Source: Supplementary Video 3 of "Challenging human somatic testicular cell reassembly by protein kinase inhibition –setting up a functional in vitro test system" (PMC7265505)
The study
The authors enzymatically dissociate adult human testis tissue into single cells, plate them, and use their reassembly in culture as a model of testicular cord formation. They test how this system responds to K252a, a broad-spectrum protein kinase inhibitor.

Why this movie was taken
It is one of four time-lapse recordings comparing no treatment, vehicle (DMSO), 500 nM and 5 µM K252a. This one is the 500 nM condition, with the inhibitor present from plating. About 500,000 primary testicular cells were seeded per well of a 24-well plate and kept at 35 °C and 5% CO2. Single panel, transmitted light (phase contrast), 10x magnification; no fluorescent marker or stain, so individual cell types are not labelled. The cell clusters are called aggregates. Recording began on day two after seeding, one frame every 10 min, 263 frames, about 44 h. No scale bar or clock is visible in the frames supplied.

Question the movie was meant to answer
How do the cells and aggregates behave over time in the presence of 500 nM K252a?

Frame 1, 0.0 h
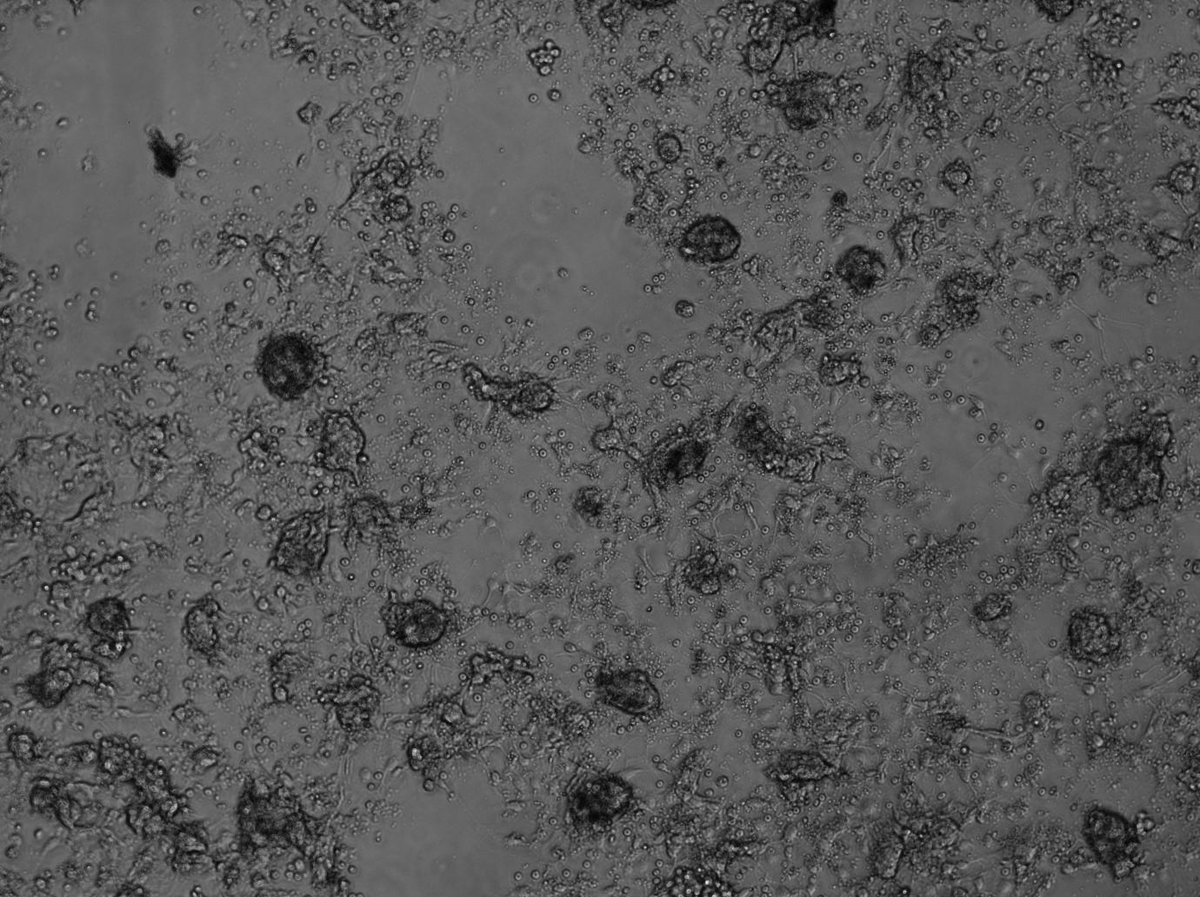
Adult human testis cells, dissociated into single cells, are rebuilding multicellular structure without their original tubule scaffold. Such preparations usually contain Sertoli cells, contractile peritubular myoid cells, Leydig and other interstitial cells, and germ cells, but nothing here is labelled, so I can't assign identities. In testis cultures generally, somatic cells attach, migrate and adhere to one another, and actomyosin tension compacts them and can draw clusters together into cords. Those steps depend on kinase signalling, including growth-factor receptors. K252a inhibits Trk receptors and several serine/threonine kinases, so the experiment asks which behaviours survive 500 nM.

By day two, with inhibitor present since plating, attachment and early aggregation have clearly happened. Some aggregates are compact, dense and smoothly rounded, suggesting tight cohesion under tension, while others remain loose and irregular, so assembly is at mixed stages. Flattened and spindle-shaped cells lie between them, and thin processes reach out from several aggregate margins, possible routes for traction or recruitment. Many small round cells and granules remain unincorporated, probably germ cells, dying cells and dissociation debris. No long cords link the aggregates, and patches of substrate are bare. One frame can't show whether assembly is progressing or stalled, or attribute this state to K252a.

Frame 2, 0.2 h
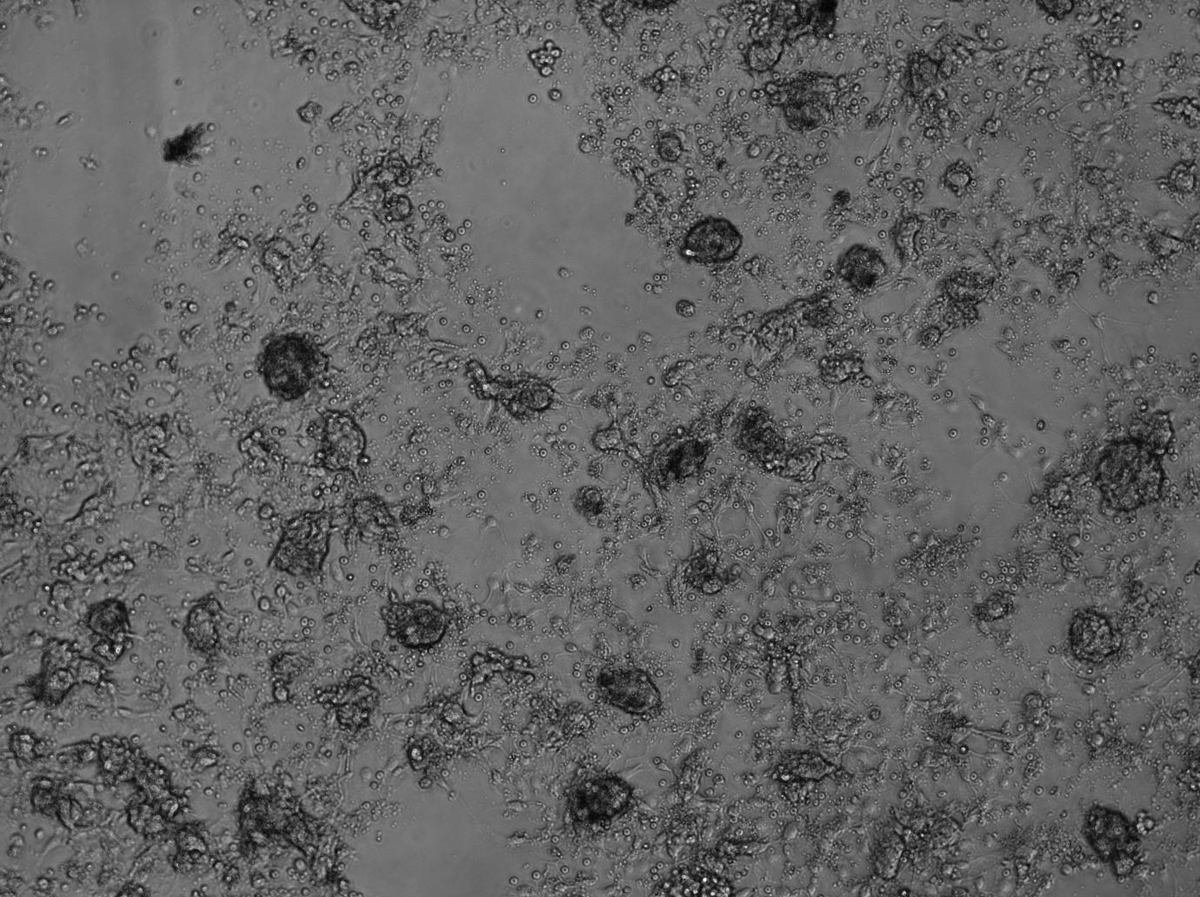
The aggregates hold their shape and spacing over these ten minutes, as expected if compaction and cell-driven movement work over hours. The round, dense aggregates keep their outlines, the loose ones stay irregular, and none visibly fuse or take in a neighbour. The elongated aggregate keeps fine processes at its margin, so its attachments persist, but I see no net pull. Slightly crisper cell edges probably reflect focus rather than new spreading.

The clearest movement is of the dark, ragged clump on the bare substrate, which turns and shifts slightly while the aggregates around it stay put. It is probably a loosely held tissue fragment or debris carried by the medium, although traction from a few attached cells can't be excluded. Some small round bodies also change position, consistent with weak attachment. This short stability neither shows that K252a has stalled assembly nor rules it out.

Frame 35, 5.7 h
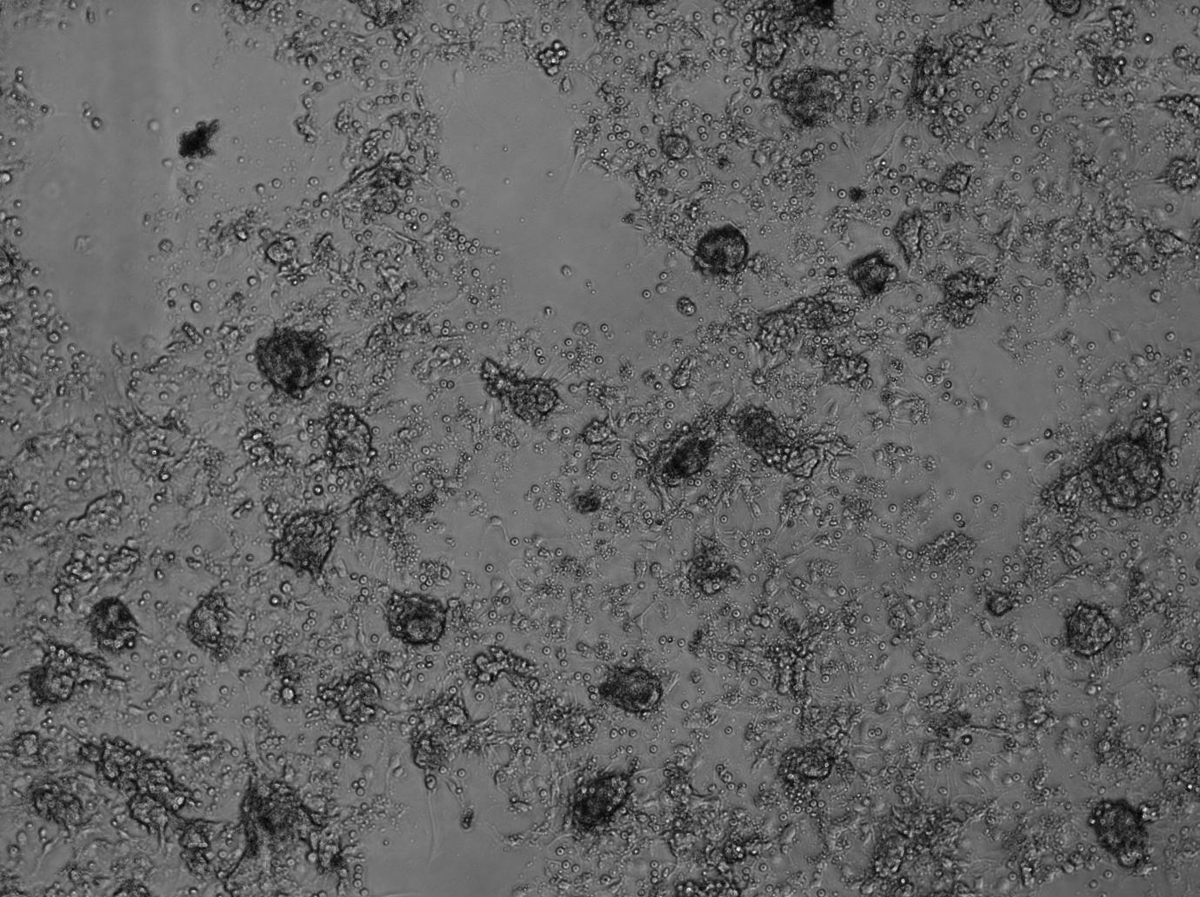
The somatic cells are still remodelling individual aggregates, so 500 nM K252a has not abolished shape change or cohesion. The large dense aggregate stays compact but gradually goes from round to broader and angular, mostly after about 3 h. Its smaller dense counterpart beside the cell-rich region also becomes angular, while the neighbour bordering bare substrate becomes rounder. Uneven actomyosin tension and adhesion to the substrate probably drive these opposing changes, although aggregate rotation could contribute.

In the lower-left cell-rich area, an irregular aggregate becomes more stellate, with stout processes anchored around it, suggesting spreading or traction by contractile cells, perhaps peritubular. The elongated aggregate draws in and thickens its narrow arm, consistent with local compaction. Yet the main aggregates keep their spacing, and none of them fuse or form cords: remodelling is local, not long-range. The dark clump turns back and forth with little net travel, favouring loosely tethered debris over directed migration.

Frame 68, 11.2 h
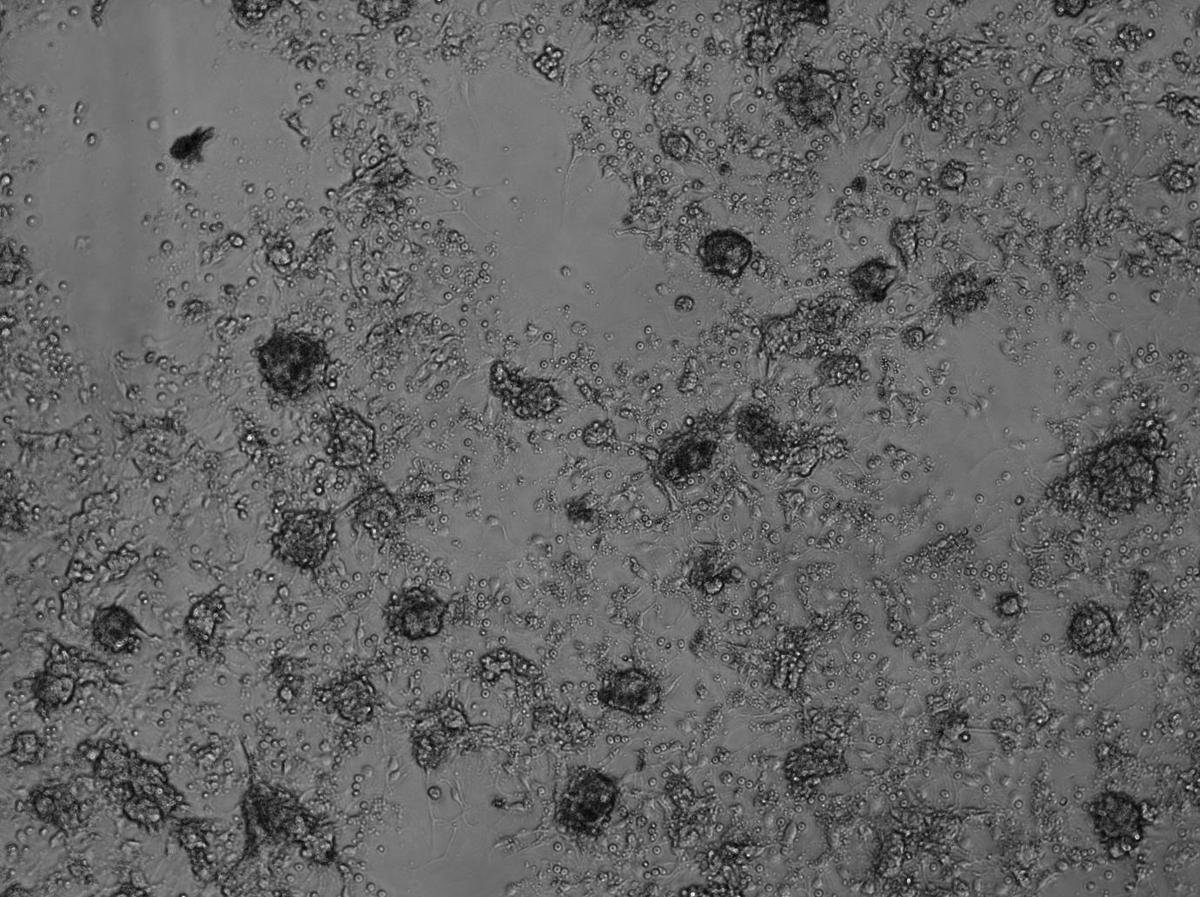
Local compaction is now the main activity: somatic cells inside several aggregates pull together and smooth their outlines, so cohesion and contractility still work in 500 nM K252a. The dense aggregate at the lower centre, elongated and ragged at 5.7 h, rounds up gradually, and the pointed aggregate in the left-centre group loses its lower corner. Nearby, a loose two-part cluster consolidates into one more continuous mass. Cadherin-type adhesion plus cortical actomyosin tension probably drives this, as in other cell aggregates.

Where substrate attachments hold, tension seems to be directed outward instead. The stellate aggregate becomes more triangular, with a long, taut process, and the thin strand between the left-centre aggregate and its looser neighbour, already there at 5.7 h, persists as a taut bridge. These could be contractile peritubular cells, but nothing identifies them.

The larger aggregates keep their spacing, including the close central pair, so no cord forms. Many round cells remain unincorporated. Whether the inhibitor limits longer-range assembly requires the vehicle control.

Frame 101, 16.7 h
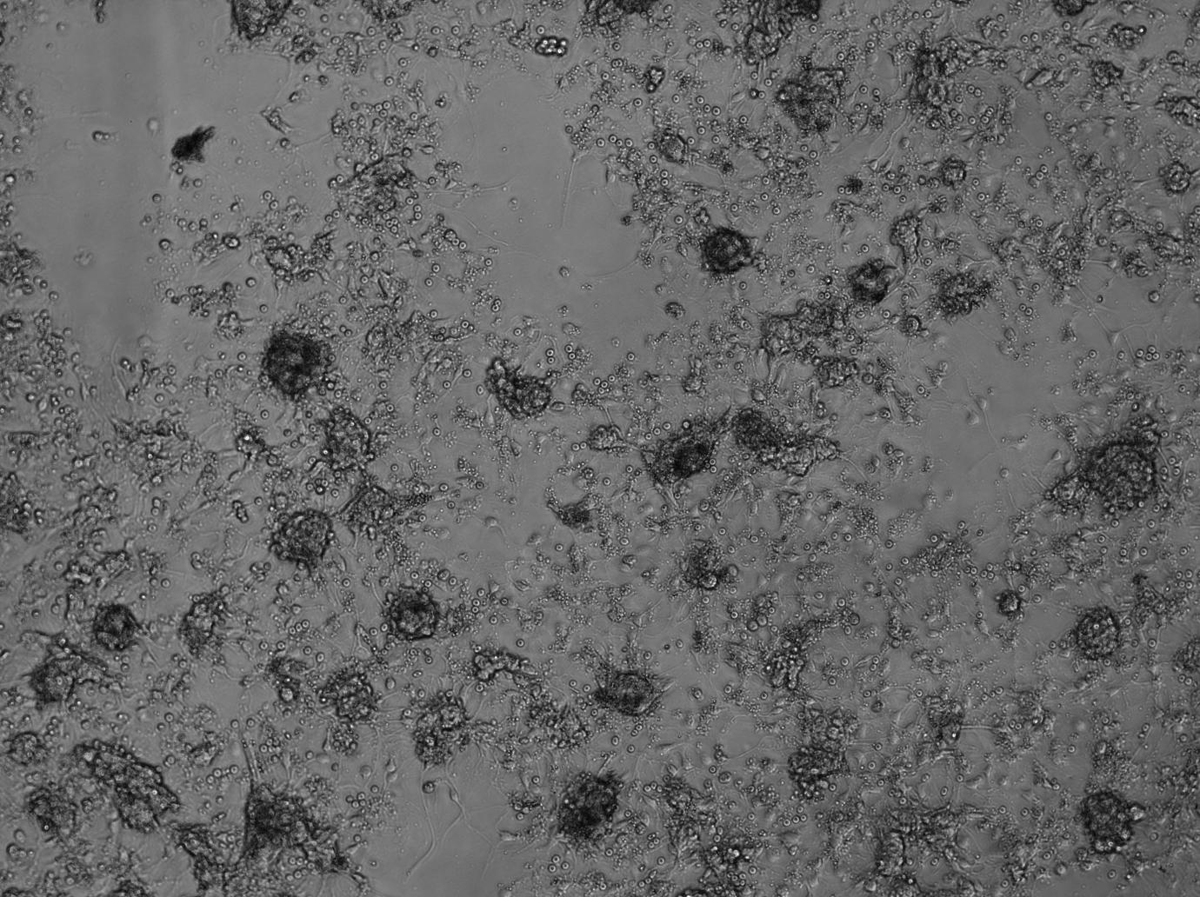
Adhesion to the substrate is now competing with cohesion at some margins: cells reach outward while the dense cores hold together. One of the dense lower-centre aggregates acquires a fringe of radial, spindle-like processes from about 13 h, although its overall footprint hardly changes, and its neighbour below becomes spikier along its upper edge. The single pointed process of the small dense lower-left aggregate gives way to a spray of slender cells on the same side. Actin-driven protrusion and new matrix adhesions probably underlie this, so 500 nM K252a has not blocked either; in carcinosarcoma cells, K252a suppressed polarity and locomotion only at micromolar doses (PMC1978012). The spindle cells could be peritubular or fibroblast-like.

The loose left-centre neighbour is drawn into a star shape, with its strand to the adjacent aggregate persisting, which supports a load-bearing link. Yet the two do not close their gap. In the close central pair, the left aggregate simply keeps the dense core and looser skirt it had at the start. Inward tension still prevails in the elongated central aggregate, which shortens. Still no fusion or cords.

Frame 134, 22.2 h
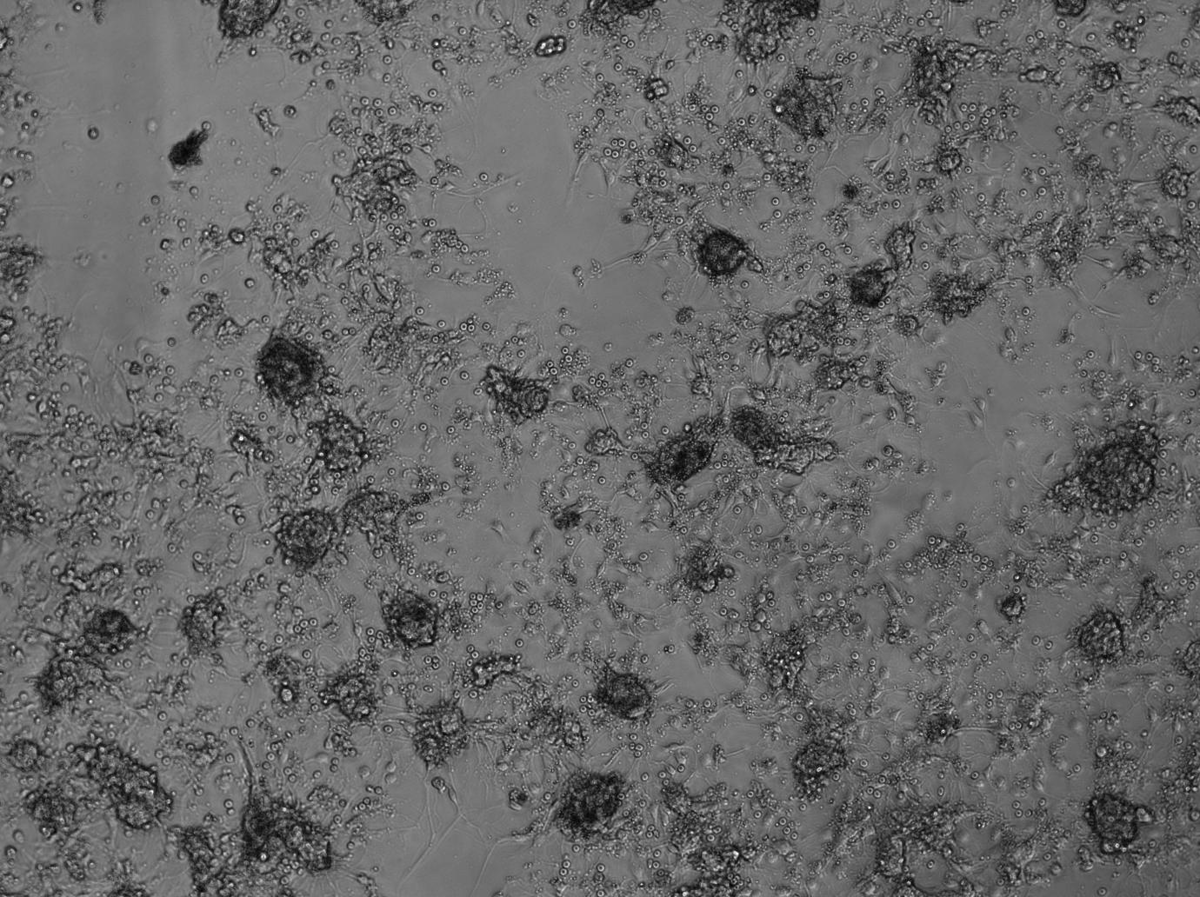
Cohesive tension draws one margin back in while other aggregates send out cells or lean on neighbours, so 500 nM K252a leaves a dynamic balance rather than a steady shift towards adhesion. The fringed lower-centre aggregate rounds up and loses much of its fringe, its footprint shrinking by about 7%, probably as actomyosin pulls in weakly anchored cells. The triangular lower-left aggregate becomes blockier, and its long process more curved, suggesting reduced tension along it. Slender cell processes lengthen in the lower clearing; these could be migratory peritubular or fibroblast-like cells.

Short-range contacts are starting. The small dense lower-left aggregate settles onto its looser neighbour until their margins touch by about 22 h. The left-centre aggregate's loose neighbour moves in along their strand, with centre spacing about 7% smaller. The round upper-central aggregate appears to recruit: a small clump that has lain beside it since the start stretches into a stubby body attached to its flank, mostly from about 19 h. At upper right, a loose group reaches the small dense aggregate beside it, possibly an early joining, though overlap would look alike. Large aggregates remain separate, without cords.

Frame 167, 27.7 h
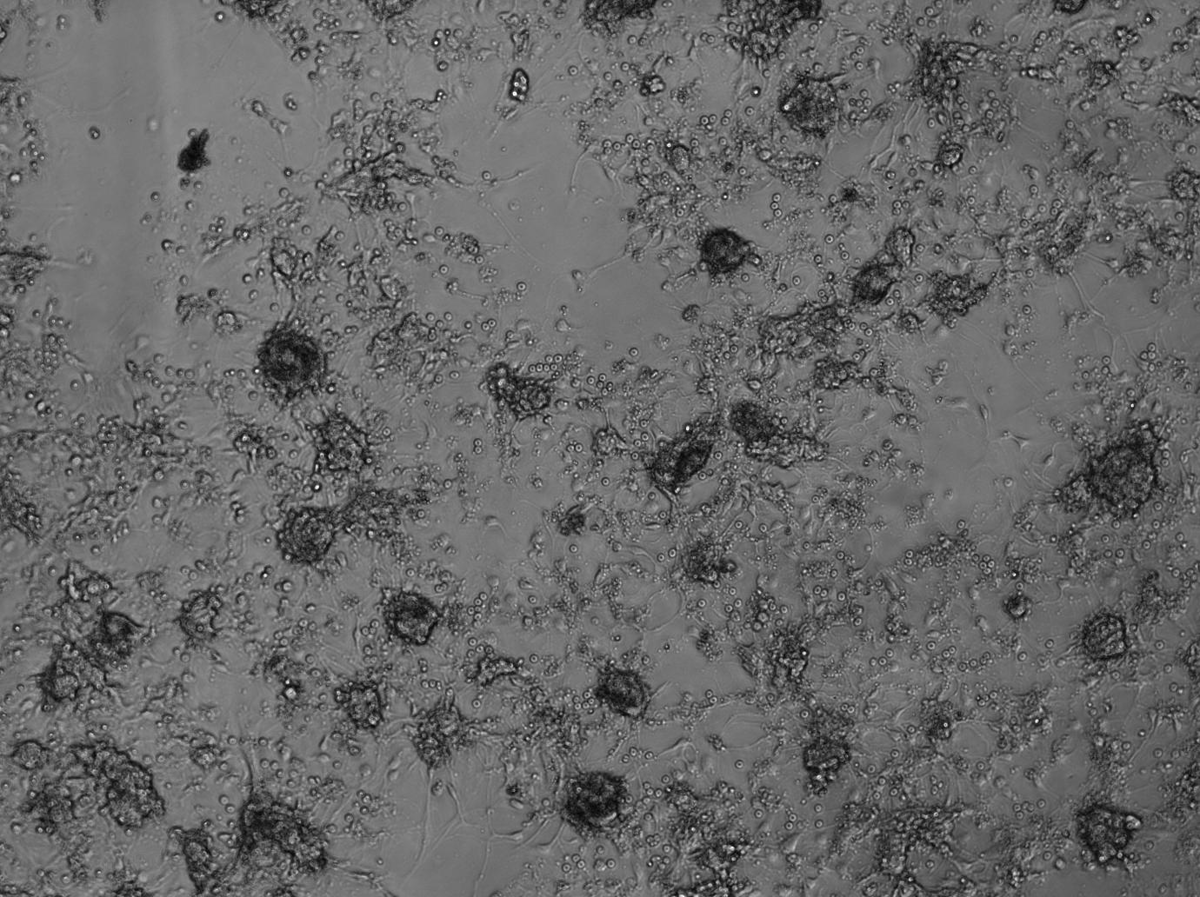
Aggregates are now beginning to connect at short range, while cohesion still rounds up individual cores. The left-centre aggregate and its loose neighbour become nearly continuous as the neighbour elongates against it along their strand, which suggests early joining, though not a cord; a third aggregate just above them starts to edge closer. At lower left, the small dense aggregate presses further against its looser neighbour. At upper right, the small dense aggregate stretches toward the loose group touching it, favouring real adhesion over overlap. Traction through shared contacts probably drives these moves.

The large dense left aggregate rounds up but keeps a radial fringe and, from about 25 h, extends a thin strand toward a small cluster above, so compaction and protrusion coexist. The stubby clump on the flank of the round upper-central aggregate shortens toward it but stays attached, as expected if it is being pulled in. In the upper-left loose cluster, spindle-like cells spread outward, probably peritubular or fibroblast-like. The large aggregates otherwise stay separate in 500 nM K252a, including the central pair.

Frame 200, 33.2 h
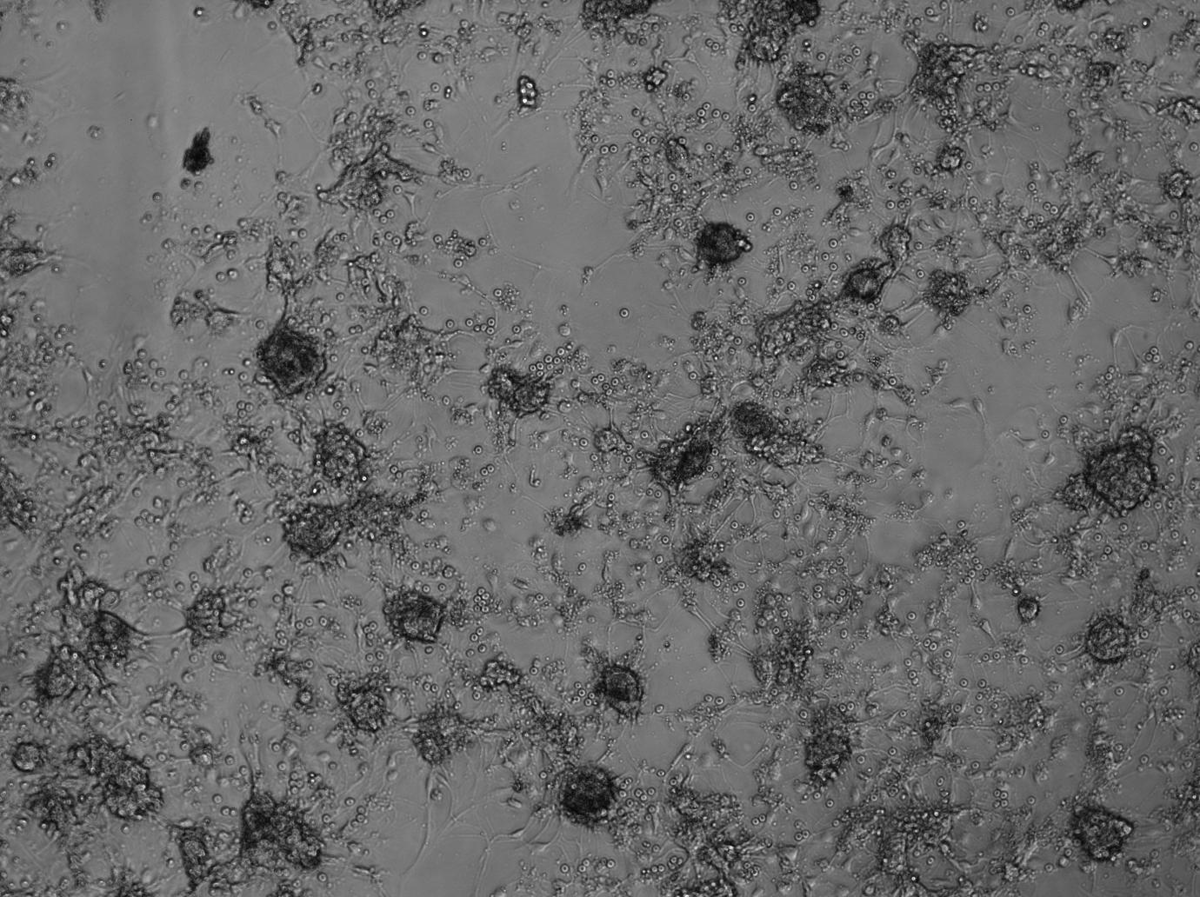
Contractile cells are now putting tension on thin links between neighbouring clusters, while each core keeps compacting. The large left aggregate draws out a pointed apex where its strand meets the small cluster above, and its radial fringe shrinks. The cluster has come slightly closer while the large core barely moves, which suggests pull concentrated along one attachment. In the lower-left group, a curved process joins an aggregate to the small cluster on its right from about 30 h and looks taut by 32 h, a new short-range connection.

Whole aggregates are also drawing together. The third, upper aggregate of the left-centre group moves toward the joined pair below, cutting their centre spacing by about 14% in this interval, although a clear gap remains.

Linking need not lead to merging. The upper-right dense aggregate rounds up, and its contact with the loose group above narrows to a curved neck. The looser cluster to its right condenses into a rounder mass with radial processes, and the upper-left spread cluster gathers into denser strands, again showing that spreading is reversible. The central pair remains separate. In 500 nM K252a, cells still build and load bridges, but none has thickened into a cord.

